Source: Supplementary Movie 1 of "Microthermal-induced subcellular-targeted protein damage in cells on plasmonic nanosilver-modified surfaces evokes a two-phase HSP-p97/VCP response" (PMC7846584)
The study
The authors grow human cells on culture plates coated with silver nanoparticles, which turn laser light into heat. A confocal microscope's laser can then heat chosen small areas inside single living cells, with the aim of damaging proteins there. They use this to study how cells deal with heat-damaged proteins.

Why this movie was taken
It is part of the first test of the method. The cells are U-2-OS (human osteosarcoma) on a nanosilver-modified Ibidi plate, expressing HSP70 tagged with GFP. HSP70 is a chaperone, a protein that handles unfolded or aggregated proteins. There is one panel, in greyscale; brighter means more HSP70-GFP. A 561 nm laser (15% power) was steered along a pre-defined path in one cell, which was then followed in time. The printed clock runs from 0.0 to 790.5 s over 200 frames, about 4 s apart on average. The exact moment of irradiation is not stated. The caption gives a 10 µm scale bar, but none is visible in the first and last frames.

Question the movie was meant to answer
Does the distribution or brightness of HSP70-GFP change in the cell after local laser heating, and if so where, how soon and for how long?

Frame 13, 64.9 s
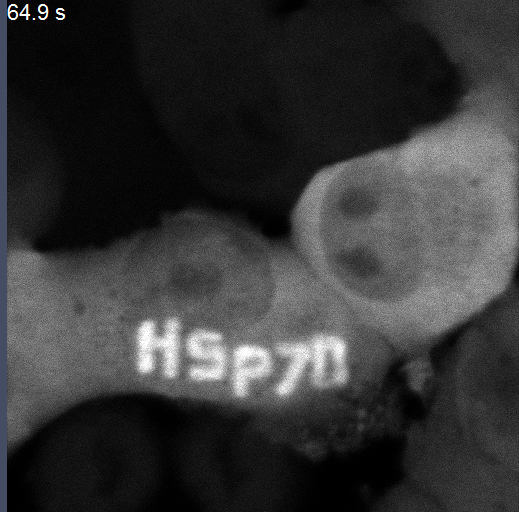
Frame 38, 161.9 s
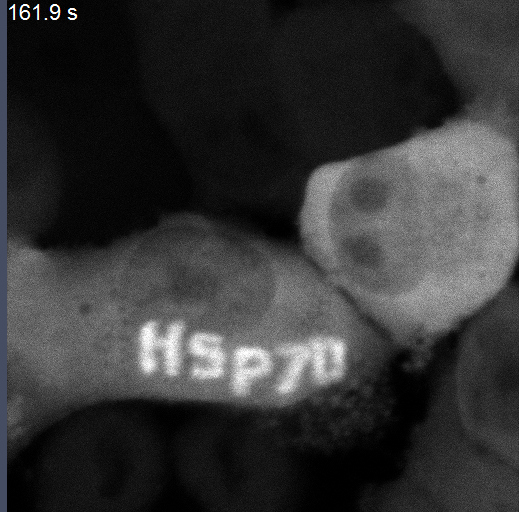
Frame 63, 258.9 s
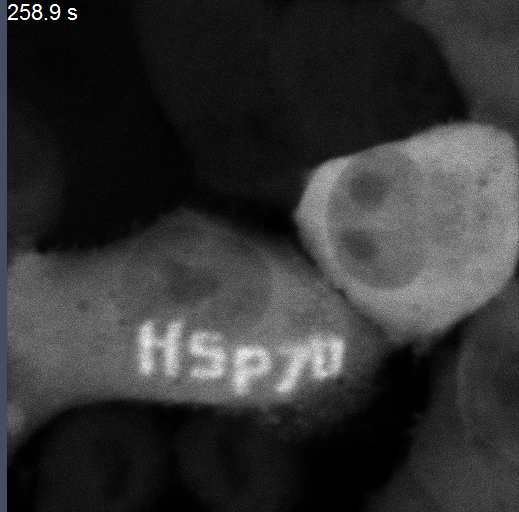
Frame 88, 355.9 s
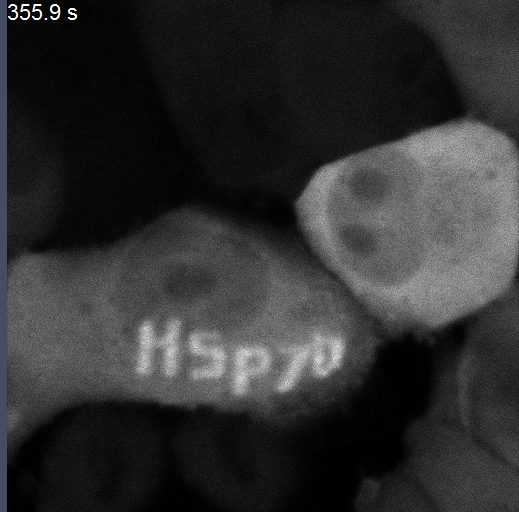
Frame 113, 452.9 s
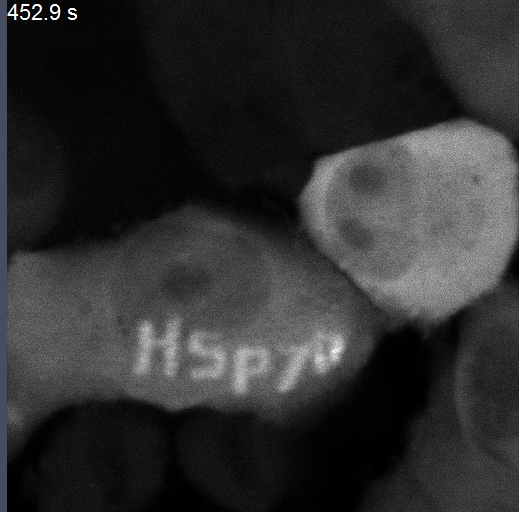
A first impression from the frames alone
The treated cell's soluble HSP70-GFP does not refill as the letters fade. Seen: the two bright cells begin with similar cytoplasmic brightness, but the treated cell ends clearly dimmer although most excess signal has left the letters. The earlier notes put the fall in section signal after 64.9 s at about a quarter, against about a tenth in the neighbour. Known: chaperone released from clients should rejoin a fast-diffusing pool. Inference: the missing reporter may lie outside the section, leak through a heat-permeabilised membrane, be degraded, or become less fluorescent. Leakage would mean the method injures the membrane, which matters for reading HSP70 loss as repair. The neighbour's contraction may hide its own bleaching and exaggerate the difference.

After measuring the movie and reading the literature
Heated cell stays dim after chaperone letters fade
In the one cell that had a word heat-written into it, the freely moving tagged chaperone fell by about 30% in the imaged slice and did not recover as the bright letters faded, while none of six unheated cells fell by more than about 9%; the cause was not tested, and the protein may have left the cell, been diluted, moved out of the slice or glowed less.

The cause of this loss cannot be tested here: there is no Z-stack, membrane dye, inert reporter or sham cell, and only one heated cell in one movie.

What is seen is firm for that cell. HSP70-GFP away from the letters falls to about 0.70 of its start, in nine shifted boxes and after division by the neighbour (0.665 against a four-cell mean). None of six bystander cells fell by more than 9%, though several are dim and thus weak controls. The treated nucleus falls less, to 0.83. Display is linear and gain steady.

The fall has two steps. In the first minute the soluble pool drains into the letters, first nearby and then throughout; the letters' excess reaches 18% of the body signal, while total section signal stays within about 4% of its start. This is ordinary recruitment. The total then falls to about 0.7, mostly by 450 s, as the letters give up most of their excess. The soluble signal does not rise. Whether it is then flat (against the neighbour) or still creeping down (against the four-cell mean) depends on the reference. The late release is small, so only the overall deficit is secure. The rise from 400 to 600 s is shared by other cells and is not recovery.

Bleaching is unlikely as the main cause, but neighbour cytoplasm itself went from 1.07 to 0.91, so a few per cent is possible. Loss of reporter from the cell (about 40%) fits the cell-specific fall and the frothing and disappearance of the lower-right lamella. Against it, the fall begins late for a laser-made hole, the far left is lower than the region near the letters at 170 s, and no plume is seen. A change in shape, volume or height (about 38%) is nearly as likely: nuclear outline and cytoplasmic texture change as the cell contracts. The optical section is uncertain, because the caption says U-2-OS on Ibidi while Supplementary Fig. 2a shows the same field as H1299 on TPP, where a 0.6 NA lens was used.

The paper shows the dim cell at 760 s without comment; I found no plot of the soluble pool. Its ratio divides by an unheated reference. A fall like this would inflate it by about 15% near 90 s, but the one listed reference, in a small-spot experiment, does not fall, and a striped cell in Fig. 5a brightens. Wound leakage and laser-nanoparticle membrane injury are known. What is new is a measurement in one cell: a caution, not a mechanism.

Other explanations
Shape change, water uptake or axial movement of the treated cell, about 38%, nearly equal. For: cell contracts and loses its lamella; nuclear outline sharpens and granular cytoplasm texture vanishes; nucleus and cytoplasm change unequally; far-left region falls first by 170 s; left end is out of frame; shared wobble shows some drift. Objective uncertain: caption says Ibidi (40x water), Supplementary Fig. 2a labels the same field H1299 on TPP, where a 0.6 NA lens was used. Against: letter width has no trend; the contracting neighbour does not dim. Nuclear swelling could not be measured.
Binding out of plane or reduced GFP fluorescence, about 12%. For: specific to the heated cell. Against: no new bright structures; no direct test.
Photobleaching as main cause, about 5%. Against: 0 of 6 bystanders fell by more than 9%. For a minor part: neighbour cytoplasm went 1.07 to 0.91, and no sham cell of the same shape exists, so a few per cent cannot be excluded.
Degradation within minutes, below 5% (inference from speed).

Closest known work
PMC7846584 (source, opened): same cell; dimming visible in Supplementary Fig. 2a, not described or measured. Nearest paper.
PMC4197445 (opened in passages): cut Dictyostelium cells lose cytoplasmic dye at once, leak stops in about 3.5 s. Same: fluorescence loss from a wounded cell that stops. Differs: small dye, mechanical cut, seconds not minutes; the timing speaks against a simple wound here.
PMC4323028 (opened in a passage; abstract): femtosecond laser on cell-adhered gold nanoparticles permeabilises membranes; inflow of dextran measured. Differs: pulsed laser, inflow, no chaperone.
PMC5964096 (abstract only): laser-made wounds in Dictyostelium close in 2-4 s.
PMC7023522 (opening only): light-heated gold substrate detaches single cells; bears on the shape rival.
Left as new: only the measurement, in one cell, of a two-step fall without refill. Ten searches (titles and abstracts) found no report of it.

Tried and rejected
Watershed outlines jumped between touching cells and lamella, so fixed polygons were used; they do not follow movement. Automatic nuclear width was unstable (121-165 px), so swelling is untested. Distance from letters does not support escape through the heated spot: far left is lowest at 170 s and at 783 s, though edge retraction may contribute. Saturation, gain change and repeated frames rejected. The rise from 402 to 600 s rejected as refill because bystanders share it. My earlier statements that loss is even and plainly stops were too strong and are withdrawn.

